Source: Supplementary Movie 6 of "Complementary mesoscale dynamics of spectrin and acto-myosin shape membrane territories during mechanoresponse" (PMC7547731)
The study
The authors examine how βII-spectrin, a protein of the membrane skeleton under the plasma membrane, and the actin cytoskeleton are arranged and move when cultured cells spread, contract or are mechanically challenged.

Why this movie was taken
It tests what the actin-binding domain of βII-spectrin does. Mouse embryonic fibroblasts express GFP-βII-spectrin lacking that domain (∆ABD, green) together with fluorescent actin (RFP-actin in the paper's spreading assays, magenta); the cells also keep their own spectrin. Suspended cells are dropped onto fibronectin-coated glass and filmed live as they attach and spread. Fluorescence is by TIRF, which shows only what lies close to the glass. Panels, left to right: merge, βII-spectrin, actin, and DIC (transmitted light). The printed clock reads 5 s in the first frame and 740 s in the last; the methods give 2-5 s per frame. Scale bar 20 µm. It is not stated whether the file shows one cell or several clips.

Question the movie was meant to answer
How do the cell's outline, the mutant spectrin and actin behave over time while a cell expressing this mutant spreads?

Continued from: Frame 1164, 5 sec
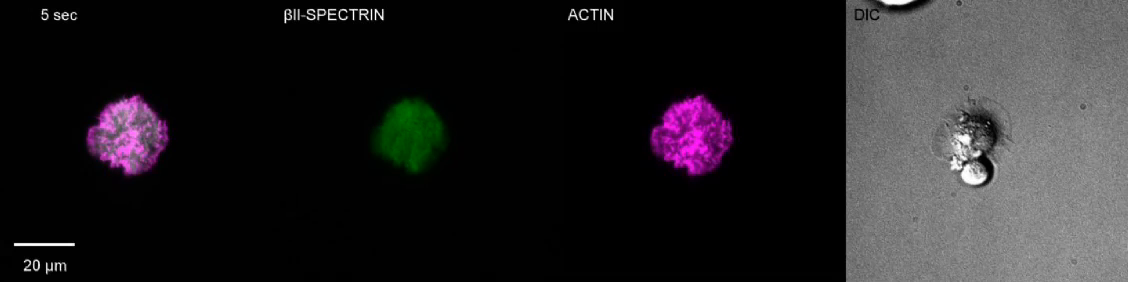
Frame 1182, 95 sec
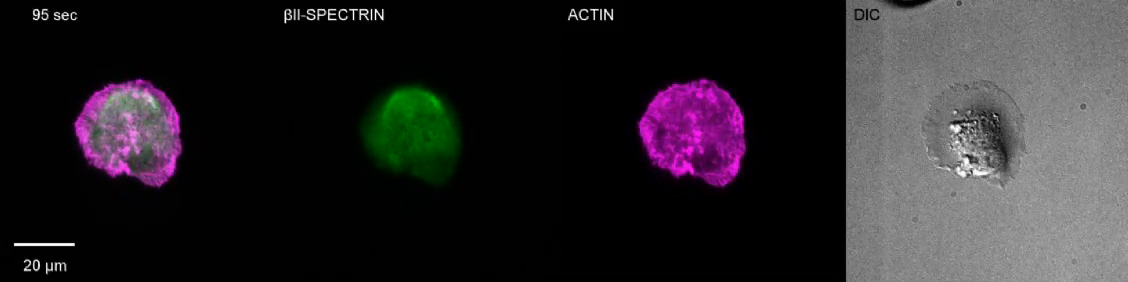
The fibroblast spreads steadily on most sides, its footprint growing from about 26 to 36 µm in 90 s, an edge advance near 3 µm per minute, with no retraction yet. DIC shows a widening skirt around the thick body.

Its actin reorganises as it goes: the coarse network thins, leaving central patches, while a brighter margin becomes nearly continuous by 65 s. This favours remodelling of rounded-cell cortex, perhaps recycling subunits to lamellipodial polymerisation at the edge. The margin lags beside the attached round object, leaving a notch, while a lobe pushes out next to it from about 50 s. The object merges with the body's outline by 95 s, so it was probably a large bleb being drawn in, though it may have moved over the body.

∆ABD spectrin expands behind the margin and stays faint there. From about 80 s it forms a brighter arc inside one flank's rim, partly overlapping actin, perhaps membrane folding or a lamella boundary. It continues dimly through an actin-poor area beside the new lobe.

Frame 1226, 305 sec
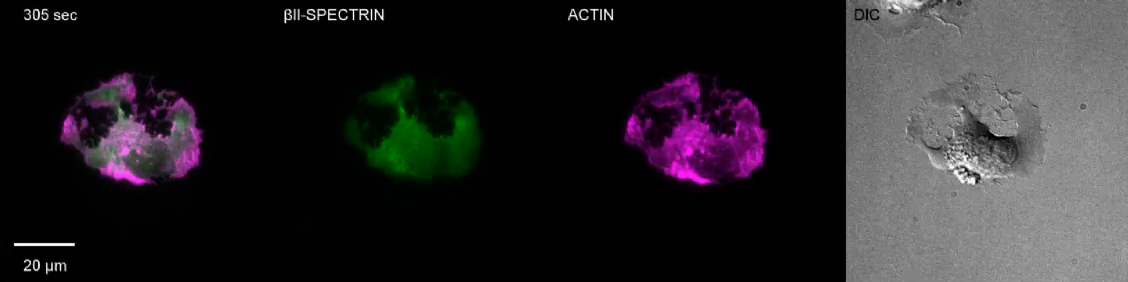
The fibroblast's spreading sheet fails from within while much of its margin holds, unlike the edge-first collapse of the other two cells. Its area stops growing by about 170–200 s, near 39 µm mean diameter, after the notch fills, though it keeps lengthening along one axis. On one flank the rim creeps outward about 1 µm while the ∆ABD spectrin arc shifts inward, by about 2 µm between 200 and 230 s, so an actin-poor band widens between them. Rim adhesions probably hold as myosin pulls the interior inward.

An opening of about 60 µm² then appears within 15 s, at 245 s, and a second starts across the band by 260 s. Both enlarge through much of the arc, leaving strands and islands of rim. Both proteins vanish there and DIC shows matching crater-like edges, favouring true holes over membrane merely lifted from the glass. In endothelial cells, micrometre-wide tunnels open when the actomyosin cytoskeleton relaxes and the cell spreads thin (PMC5490010), so loss of cortical support could open the sheet as well as contraction.

The other actin-poor area, beneath the body and still containing ∆ABD spectrin, stays intact, so low actin alone does not open the sheet. Weak membrane–actin coupling is not required: in a companion clip, a fibroblast expressing full-length βII-spectrin opens several holes, the largest about 18 µm wide, while spreading.

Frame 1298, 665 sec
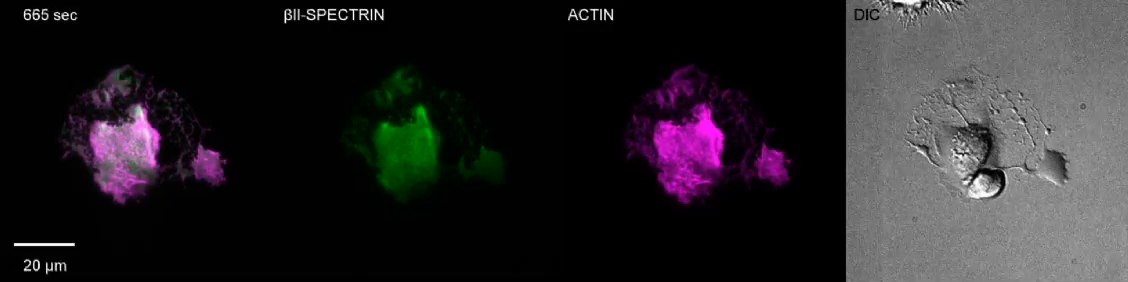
The fibroblast does not reseal its torn sheet: the openings widen and join, and the body separates from most of its margin. In endothelial cells, by contrast, such tunnels usually reseal by membrane extensions (PMC5490010). By 425 s actin has condensed along the body's edges facing the holes, as expected if myosin pulls torn cortex back toward the body. By 545 s it forms a compact patch. Stranded rim pieces and beaded threads stay behind, probably on adhesions. One piece largely fades by 545 s and another becomes ragged by 665 s, perhaps as membrane withdraws or detaches.

One flank instead advances about 7 µm, mostly by 485 s, while its link to the body thins to a thread. This near-isolated lobe keeps both proteins, so local polymerisation probably continued there.

DIC shows the thick body itself dividing into two lobes by a furrow from about 515 s. The granular lobe sits over the dense actin; the smoother one, on the side of the thread, draws in and rounds up by about 605 s as its TIRF footprint is lost. It occupies the region where the round object had merged early in spreading, so it may be that compartment rounding again as its anchorage is lost, rather than a new bleb. Two sides of the body's footprint also regain a few micrometres.

∆ABD spectrin concentrates beneath the body, overlapping dense actin, and remains faint in threads. Cytoskeletal collapse carries it along without direct actin binding.

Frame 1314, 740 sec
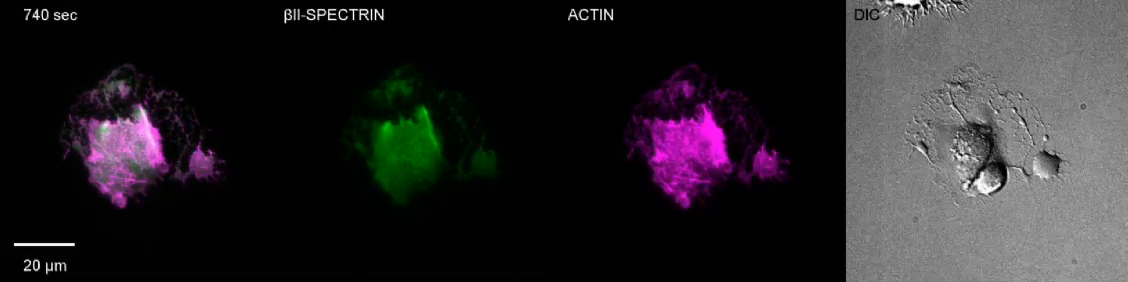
The near-isolated lobe stops behaving like a spreading edge and rounds up, so it probably keeps its own tension as well as polymerisation. Its footprint shrinks from about 12 to 10 µm, mostly after 710 s, leaving actin spikes, while DIC shows a spiky fan becoming a compact disc. A fine thread still joins it to the body. Anucleate fragments of other cells can also contract alone, though myosin is unseen here.

The granular lobe's footprint instead gains about 2 µm on several sides, and one tip becomes actin-rich, but the holes stay open. The rounded second lobe of the body shrinks slightly in DIC and does not spread again.

∆ABD spectrin sharpens into bright streaks at two corners of the torn edge, one along dense actin, perhaps as folded membrane. In all three cells the mutant follows membrane and spreading fails, by edge retraction or tearing. Retraction fits weakened membrane–actin coupling, but tearing is weaker evidence for it, because a fibroblast expressing full-length spectrin also opens holes in a companion clip.

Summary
Spreading fibroblasts balance actin polymerisation at the edge, integrin grip on fibronectin and myosin pull, while spectrin supports the membrane. The notes follow the last three of six clips, each with its own clock.

Cell 1's footprint grew from about 22 to 38 µm by 140 s, then collapsed to about 16 µm by 290 s, leaving retraction fibres. It re-spread to nearly 30 µm by 380 s and 38 µm by 785 s, with failing lobes and parallel actin bundles.

Cell 2 spread until about 350 s while building an actin ring, then a crescent that thickened inward. One flank retracted from 350 to 485 s, and the opposite skirt released abruptly at 575–605 s. The cell recovered to about 40 µm by 845 s and held to 995 s.

Cell 3 stopped gaining area by about 170–200 s, then apparently tore inside its margin at 245 s and again by 260 s. It had not resealed by 740 s, when a near-isolated lobe had rounded up.

Myosin pull against weak adhesion probably drove the retractions; neither was labelled.

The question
The movie answers this clearly as description, but only partly for cause. The outline spreads but is not stably held: it retracts and re-spreads (cell 1, 65–425 s; cell 2, 350–965 s) or tears (cell 3, 245–305 s). The three earlier clips also retract or tear. Actin leads at rims, lobes and fibres, and condenses beneath retracting bodies. ∆ABD spectrin follows the membrane in and out and stays faint in actin-rich tips (785 s), yet inside the cell it neither follows nor avoids actin bundles (cell 1) and overlaps dense actin beneath the body (cell 2, 995 s; cell 3, 740 s). Its own actin binding is therefore not needed for it to travel with the cell.

Companion clips with full-length spectrin help only in part. One untreated cell spreads and holds its area for over 600 s, with small edge fluctuations, which fits the mutant's instability being abnormal. Full-length spectrin is also weak in the rim, however, and another full-length cell opens holes while spreading. Repeated collapse is thus the better candidate for a mutant effect; tearing and the sparse rim are not specific to it. With few, chosen cells and endogenous spectrin present, cause remains open.

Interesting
First, cell 3's sheet opened within 15 s across a band that had lost actin, beside an inward-shifting ∆ABD spectrin arc (200–245 s). I am fairly sure the openings are holes, because DIC matches, but unsure of the cause, as full-length cells open them too. In endothelial cells, such tunnels follow actomyosin relaxation and then reseal (PMC5490010); these did not. A membrane dye would test the holes; counting holes and resealing with full-length and ∆ABD spectrin, with and without blebbistatin, would test the cause.

Second, cell 3's lobe, joined to the body by a thread, advanced mostly by 485 s and rounded up by 740 s, so protrusion and contraction may run locally. Confidence is moderate, since the thread may carry material or tension. Laser-cutting the thread while imaging myosin would test this.

Third, new lobes often emerged along old retraction fibres (cell 1, 290–425 s; cell 2, 785–845 s), so surviving adhesions may guide re-spreading. The association is visible, but the mechanism is a guess. Labelled paxillin and micropatterned fibronectin could test it.

